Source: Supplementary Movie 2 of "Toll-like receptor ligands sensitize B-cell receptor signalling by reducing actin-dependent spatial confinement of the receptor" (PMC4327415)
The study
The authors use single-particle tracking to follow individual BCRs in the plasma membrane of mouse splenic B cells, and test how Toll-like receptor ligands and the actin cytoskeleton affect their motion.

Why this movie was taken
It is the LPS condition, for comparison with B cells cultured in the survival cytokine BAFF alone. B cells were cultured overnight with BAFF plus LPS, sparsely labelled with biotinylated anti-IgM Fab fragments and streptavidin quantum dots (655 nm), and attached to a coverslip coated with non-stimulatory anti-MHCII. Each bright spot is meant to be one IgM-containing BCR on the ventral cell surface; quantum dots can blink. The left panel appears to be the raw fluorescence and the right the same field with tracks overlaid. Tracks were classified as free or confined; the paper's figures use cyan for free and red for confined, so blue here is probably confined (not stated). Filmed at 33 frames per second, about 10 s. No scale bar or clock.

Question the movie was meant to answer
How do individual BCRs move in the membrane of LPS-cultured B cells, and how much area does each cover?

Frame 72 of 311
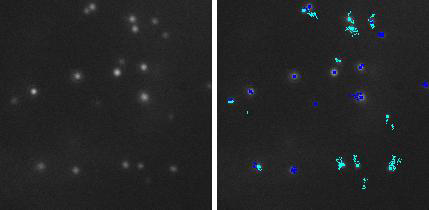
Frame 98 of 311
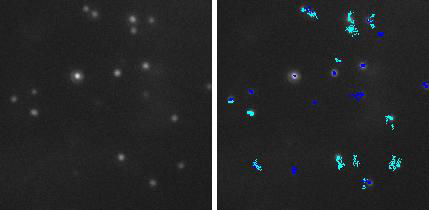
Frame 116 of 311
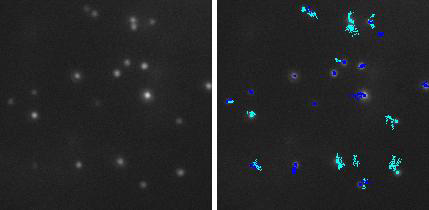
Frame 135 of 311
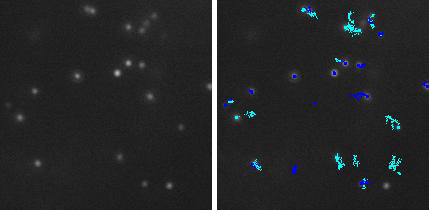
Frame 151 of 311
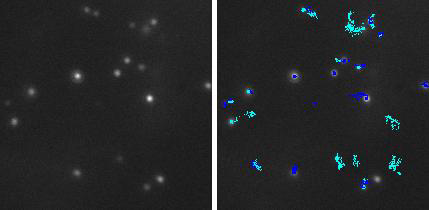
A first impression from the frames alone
Two separate receptors of opposite class trace similar L-shaped paths and turn at about the same time. Frames show the right-of-centre receptor creeping sideways, away from the field centre, until about frame 133, then turning and creeping down the field, with later pauses. The right-hand receptor moves the same sideways way from about frame 72 to 125-133, then also turns down the field by about frames 135-166. The notes treat these as independent excursions. Independent Brownian walkers should not share direction and turning time, so they may ride on the same moving membrane or cortex of one cell (inference). If so, part of the 'area covered' by a confined receptor is carriage of its corral, not diffusion. Nearby fixed receptors, such as the small bright one near the centre, do not follow, so simple stage drift is excluded. Only one pair was picked out by eye after the fact, so chance is a serious alternative.

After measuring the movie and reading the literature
Two matching receptor paths: chance is enough
Two receptors on immune cells trace similar bent paths in one movie, but this is 1 pair in 152 and about 0.7 such matches are expected by chance, so there is no good evidence that they ride on the same moving patch of membrane.

Single B-cell receptors wander in the membrane by diffusion, hindered by actin. The first reader saw two, one classed confined and one free, draw similar L shapes and turn together, and proposed that both rode on one moving patch of membrane. The direct test, imaging the cortex or cell outline, cannot be run on this movie.

The shapes are real. I tracked the spots with Gaussian fits. Between frames 72 and 240 the net displacements were (5.6, 11.3) and (9.2, 12.7) px, and positions correlated at 0.80, the best of 152 pairs. Sideways motion ended within about 12 frames of each other. Immobile spots stayed put, so this is not stage drift.

The timing is looser than described. The lower-right receptor descended from 72 to about 147; the other mainly from 166 to 240, while the first moved slightly up. From 133 to 240 the correlation is 0.38, and before frame 72 they moved differently. With each track's own slow bend removed, little is shared (0.09).

How often do unrelated receptors look this alike? Independent simulated walks predict 0.68 pairs at 0.80 among 152; one was seen. Rotating each track at random gives a best pair this good in 46% of trials, and allowing any 170-frame window, the pair's best score has P = 0.27. Both displacements are ordinary for diffusion. Three other movies, with 20-34 pairs each, show none beyond chance.

Several measurements go the other way. The pair beats its own time-shifted copies at slow lags. Over 240-frame windows it is the best pair at 0.87, with P = 0.053 after correcting for pair and window; three of four testable neighbours correlate weakly and positively with both receptors, the fourth negatively. Near pairs as a group share no motion, but my injection test shows that this would reveal a carrier reaching about 90 px, not one of 60 px. So broad carriage is unlikely, and carriage on a small patch is untested rather than excluded.

The source paper appears to plot both tracks in Fig. 2c, which also indicates that blue means confined. I found no discussion of shared motion in its text or the supplements searched. The nearest paper I opened, PMC6591008, shows actin flow carrying antigen-bound receptor clusters; carriage of single, unengaged receptors would be the new part, and it is not shown here. I conclude chance resemblance, about 82% likely, for this one pair in this one movie.

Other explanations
1. Shared carriage on a small patch of moving membrane or cortex (about 13%). For: the slow-lag correlation, near-constant separation over much of 90-311, P about 0.05 over long windows, weak positive correlation in 3 of 4 neighbours. Against: descents at different times, no correlation clearly above null at lags 1-10, 1 of 4 neighbours moving oppositely, and the mobile neighbours with full tracks moving at most about 5 px net (one partial track, n = 66, goes 19.5 px down). Pair-level power: a shared A-like carrier raises the median correlation from -0.01 to 0.29 (lag 20) and 0.47 (lag 40), but only to 0.02 at lag 1, so short-lag silence does not exclude it. Carriage across about 90 px or more would have been seen; a smaller patch would not.
2. Common geometry without flow, e.g. parallel actin tracks or a cell edge (about 4%, inference). Not testable: no actin or outline channel.
3. Stage drift or codec artefact (<1%). Against: immobile spots stay within about 1-2 px. Compression pulls centroids toward whole pixels but cannot make 10 px paths.

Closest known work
PMC4327415 (opened): source; same tracks plotted, pair coordination not discussed.
PMC6591008 (passages opened), nearest known: actin retrograde flow carries antigen-bound BCR microclusters with the surrounding actin. Same idea of carriage; differs in being antigen-engaged clusters, not single unstimulated receptors over seconds. It also tracks single IgM on anti-MHCII and reports mobility, not carriage, in the passages seen. What would be left as new is carriage of single unengaged receptors, which is not shown here.
PMC12936205 (abstract only): actin waves move receptor microclusters outward; antigen-engaged.
PMC2518865 (abstract only): virus particles in confined movement with slow drift; a drifting confinement zone is known in kind.
PMC5500227 (abstract only): actin fences transiently confine membrane proteins; no pair co-motion in the abstract.

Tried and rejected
Time-shift null on this pair alone: nominally significant at 20-40 frame lags but uncorrected for selection and non-stationary, so replaced by all-pair, all-window rotation and Brownian nulls. Near-pair group mean as a general refutation: rejected after injection showed it is blind to a 60 px carrier. Radial displacement (outward spreading): mixed signs, +20 to -15 px. Small near-pair step correlations (0.015, P = 0.07 at lag 1; 0.021, P = 0.10 at lag 5; 0.016 with null sd 0.009) lean towards shared motion but are too small to interpret. One automatic lag-20 maximum gave P = 0.04 (pair not identified); it did not hold in the curated tracks (P = 0.47, a different pair). Jump of both spots near frame 240: different directions, A (+2.8, +0.6), B (+0.6, +8.0).

